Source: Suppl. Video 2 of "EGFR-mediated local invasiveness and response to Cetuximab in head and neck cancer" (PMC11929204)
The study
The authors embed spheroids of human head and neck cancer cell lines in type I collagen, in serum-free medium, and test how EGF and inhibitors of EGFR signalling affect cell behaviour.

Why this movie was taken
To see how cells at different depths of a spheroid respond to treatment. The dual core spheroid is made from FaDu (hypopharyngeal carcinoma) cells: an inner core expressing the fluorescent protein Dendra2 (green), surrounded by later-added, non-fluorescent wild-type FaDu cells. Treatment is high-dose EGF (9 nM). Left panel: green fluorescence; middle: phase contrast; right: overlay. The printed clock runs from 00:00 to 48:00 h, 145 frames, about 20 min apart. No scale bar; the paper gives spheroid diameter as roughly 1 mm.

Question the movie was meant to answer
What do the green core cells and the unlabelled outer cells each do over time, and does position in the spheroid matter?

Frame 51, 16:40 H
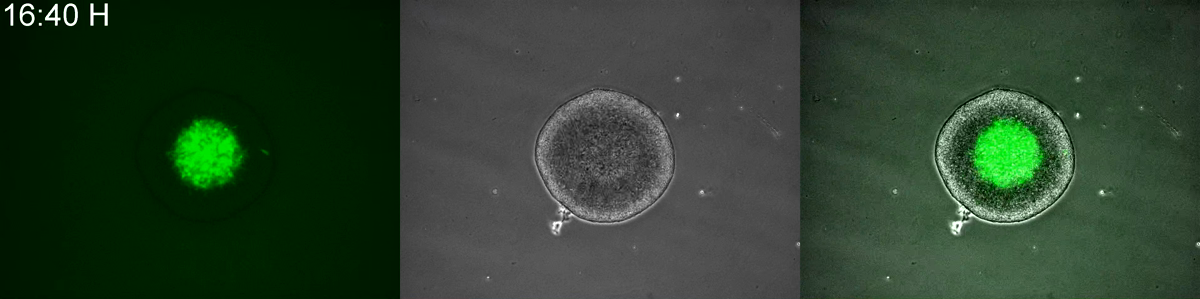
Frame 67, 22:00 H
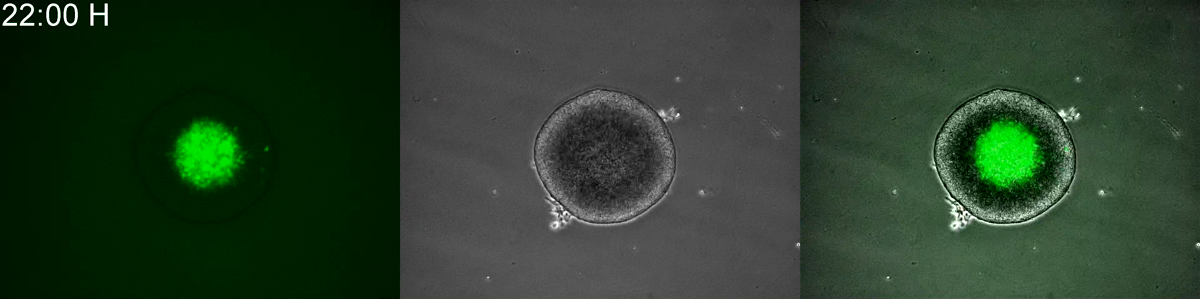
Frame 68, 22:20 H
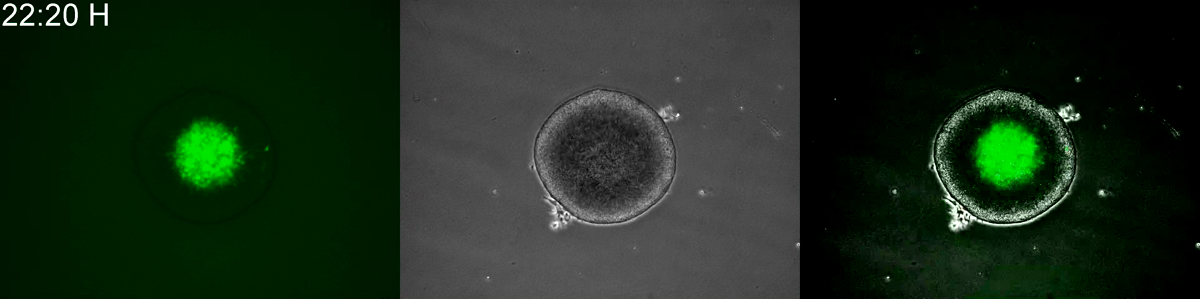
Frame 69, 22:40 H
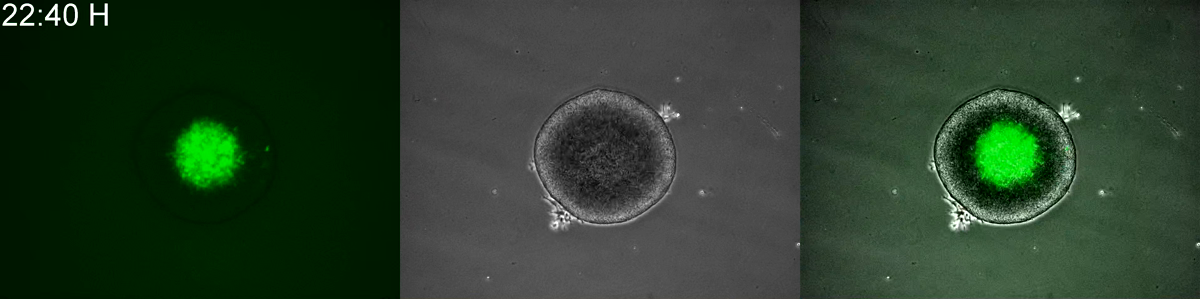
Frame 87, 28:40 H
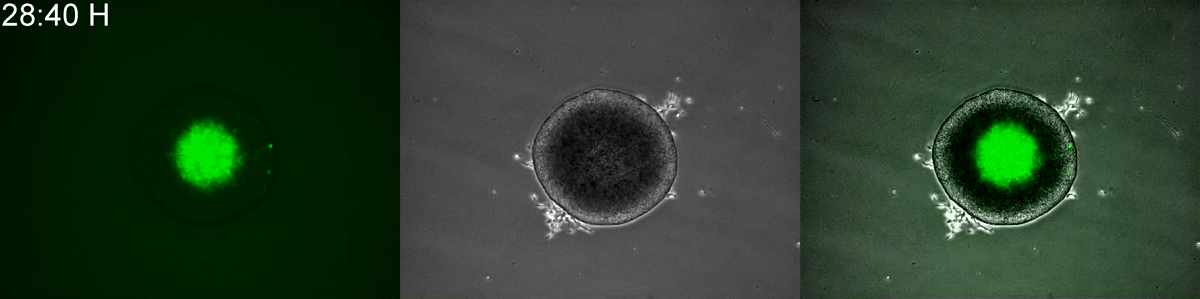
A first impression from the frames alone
The traced core cell crosses the shell in about ten hours, then stays at the rim for about a day. Seen, with the notes: this cell travels from the core margin to just inside the rim between about 06:40 and 16:40, and the upper bright cell is still there at 40:40, while a neighbouring labelled cell exits from about 35:40. Other faint labelled cells also gather in the outer shell. Inference: moving between shell cells may not be the limiting step; passing from the shell into collagen may be. An outer cell layer with strong junctions, a deposited matrix layer, a need to switch from cell-cell to collagen adhesion, or residual EGFR blockade could each hold cells there. The escapee later advances roughly two to three times faster in collagen than the traced cell did in the shell, which fits a barrier between two regimes.

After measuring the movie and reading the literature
One migrating core cell waits at spheroid edge
In a tumour-cell ball given the growth signal EGF and, as it turns out, also the blocking antibody Cetuximab, one labelled cell crossed from the core to near the edge in about eight hours and then stayed just inside it for the remaining 31 hours, but a second followed cell kept moving and got out.

Limits first: two labelled cells were followed in detail, in one spheroid, in one focal plane. The long stay is seen in one of the two, and its cause is untested.

That cell is real and well tracked. It separates from the core at about 8 h, moves straight outward at 2.25 px/h and is near the rim by 16 h. It then creeps from about 8 to about 5 px inside the edge and is still there at 48 h, at least 31 h later. Near 38 h a small piece separates and sits at or outside the rim; whether daughter, fragment or another cell is unknown. The second cell behaves differently: it drifts along the edge, keeps moving outward, crosses at 37-39 h, about two hours later than first written, and then makes 6.7 px/h in collagen. Across linked tracks, cells are not slower in the rim band than deeper in the shell, which speaks against a general pause.

The setting was wrong. The same spheroid is the third panel of the paper's first movie, labelled EGF plus Cetuximab in Fig 1B/C. Residual EGFR blockade, the reader's fourth option, becomes the leading one. In EGF alone the first labelled cells are near the rim at about 14 h and outside by about 16 h. Yet only 8 of 17 early tracks scored an exit, within roughly 1-6 h by an approximate rim; 9 did not, 7 of them still followed 7-11 h later. So waiting for hours is not special to Cetuximab; a 31 h wait could not be tested there. At 48 h about six labelled spots are outside with Cetuximab and 463 with EGF.

Unlabelled cells also enter collagen late and patchily under Cetuximab: first at 10 h lower left, beside the waiting cell only at 32-35 h. Two of two labelled exits inspected are at or near a site already opened by unlabelled cells. The simplest account is delayed, patchy entry into collagen. The claim that the shell is not limiting holds for this cell only, since most core cells never set out.

The waiting cell turns sideways, but across objects rim orientation is not distinguishable from random and resembles later EGF frames. No layer or matrix at the rim can be seen, and contact with collagen cannot be excluded.

The source passages and Fig 1 report inhibition by Cetuximab but no dwell times. Delayed, non-uniform onset is known (PMC11665421). What is new is one inner cell waiting under the rim.

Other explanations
1. Structural rim (junctional layer or deposited laminin) as a separate barrier, about 15%. For: B's drift along the rim; A's long axis turns from radial (2-26 deg, frames 25-65) to mostly tangential (75-90 deg in 9 of 10 samples from frame 109). Median angle from radial is 25 deg in the deep shell (15 objects, 95% 16-36) and 56 deg in the outer 6.5 px (12 objects, 36-69). Against: the rim angle is not distinguishable from random (45 deg); later EGF frames show the same (58 deg, 35 objects), early ones 42 deg (15 objects); rim-band speed is not reduced. Nothing was stained.
2. A already touches collagen and simply does not detach, about 15%; overlaps with the main explanation. 4-6 px is roughly one to two cell widths, and the phase halo blurs the edge. Not excluded.
3. Wrong identity, or a cell on the upper or lower surface, about 4%. Against: continuous track, projected radius about 0.88-0.95 of the rim, sharp focus. Swaps after frame 115 are possible.
4. Artefact (drift, saturation, display scaling), about 1%. Position was measured against the core and rim of the same frames; overlay flashes at 68 and 132 do not affect the green panel used.

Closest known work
Nearest: PMC11665421 (opened by passages): spheroid invasion starts after a delay, about 24 h in A549, at few non-uniform sites. Same: delayed, patchy onset. Left as new: one labelled inner cell seen waiting under the rim before exit, with Cetuximab.
PMC11929204 (source; opened by passages): same spheroids, Cetuximab blocks invasion; no single-cell dwell.
PMC10463398 (opened by passages; FaDu): Cetuximab reduces 3D invasion; endpoint at 72 h in Matrigel, no tracking in the passages read.
PMC4791242 (opened by passages; HT1080): peripheral cells elongated, radially aligned, faster; here A slows and turns mostly tangential.
PMC9498339 and PMC10605924 (opened by passages): spheroids wrapped in basement membrane perforate it before invading; no such layer was added or stained here.
PMC8887745 (opened by passages): tangential collagen fibres slow outward invasion; fibres are not visible here.
PMC12836854 (not opened; search result only): two-colour SAS/FaDu spheroids for radiosensitivity.

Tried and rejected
First rim and core-centre estimate was dragged by the printed clock; redone with the largest connected object. The phase-edge rim failed in early main frames, so main band counts before about frame 105 were not used, and early 'outside' counts there are debris. Sideways turning at the rim specific to Cetuximab looked strong with pooled frames but weakened per object and was matched in later EGF frames; dropped. A rim slowdown across the population was looked for and not found. A dwell distribution in EGF was abandoned: tight rim and crowding. The EGF-only reading of this movie was rejected. Micrometres were not used because the scale bar was too small to read.

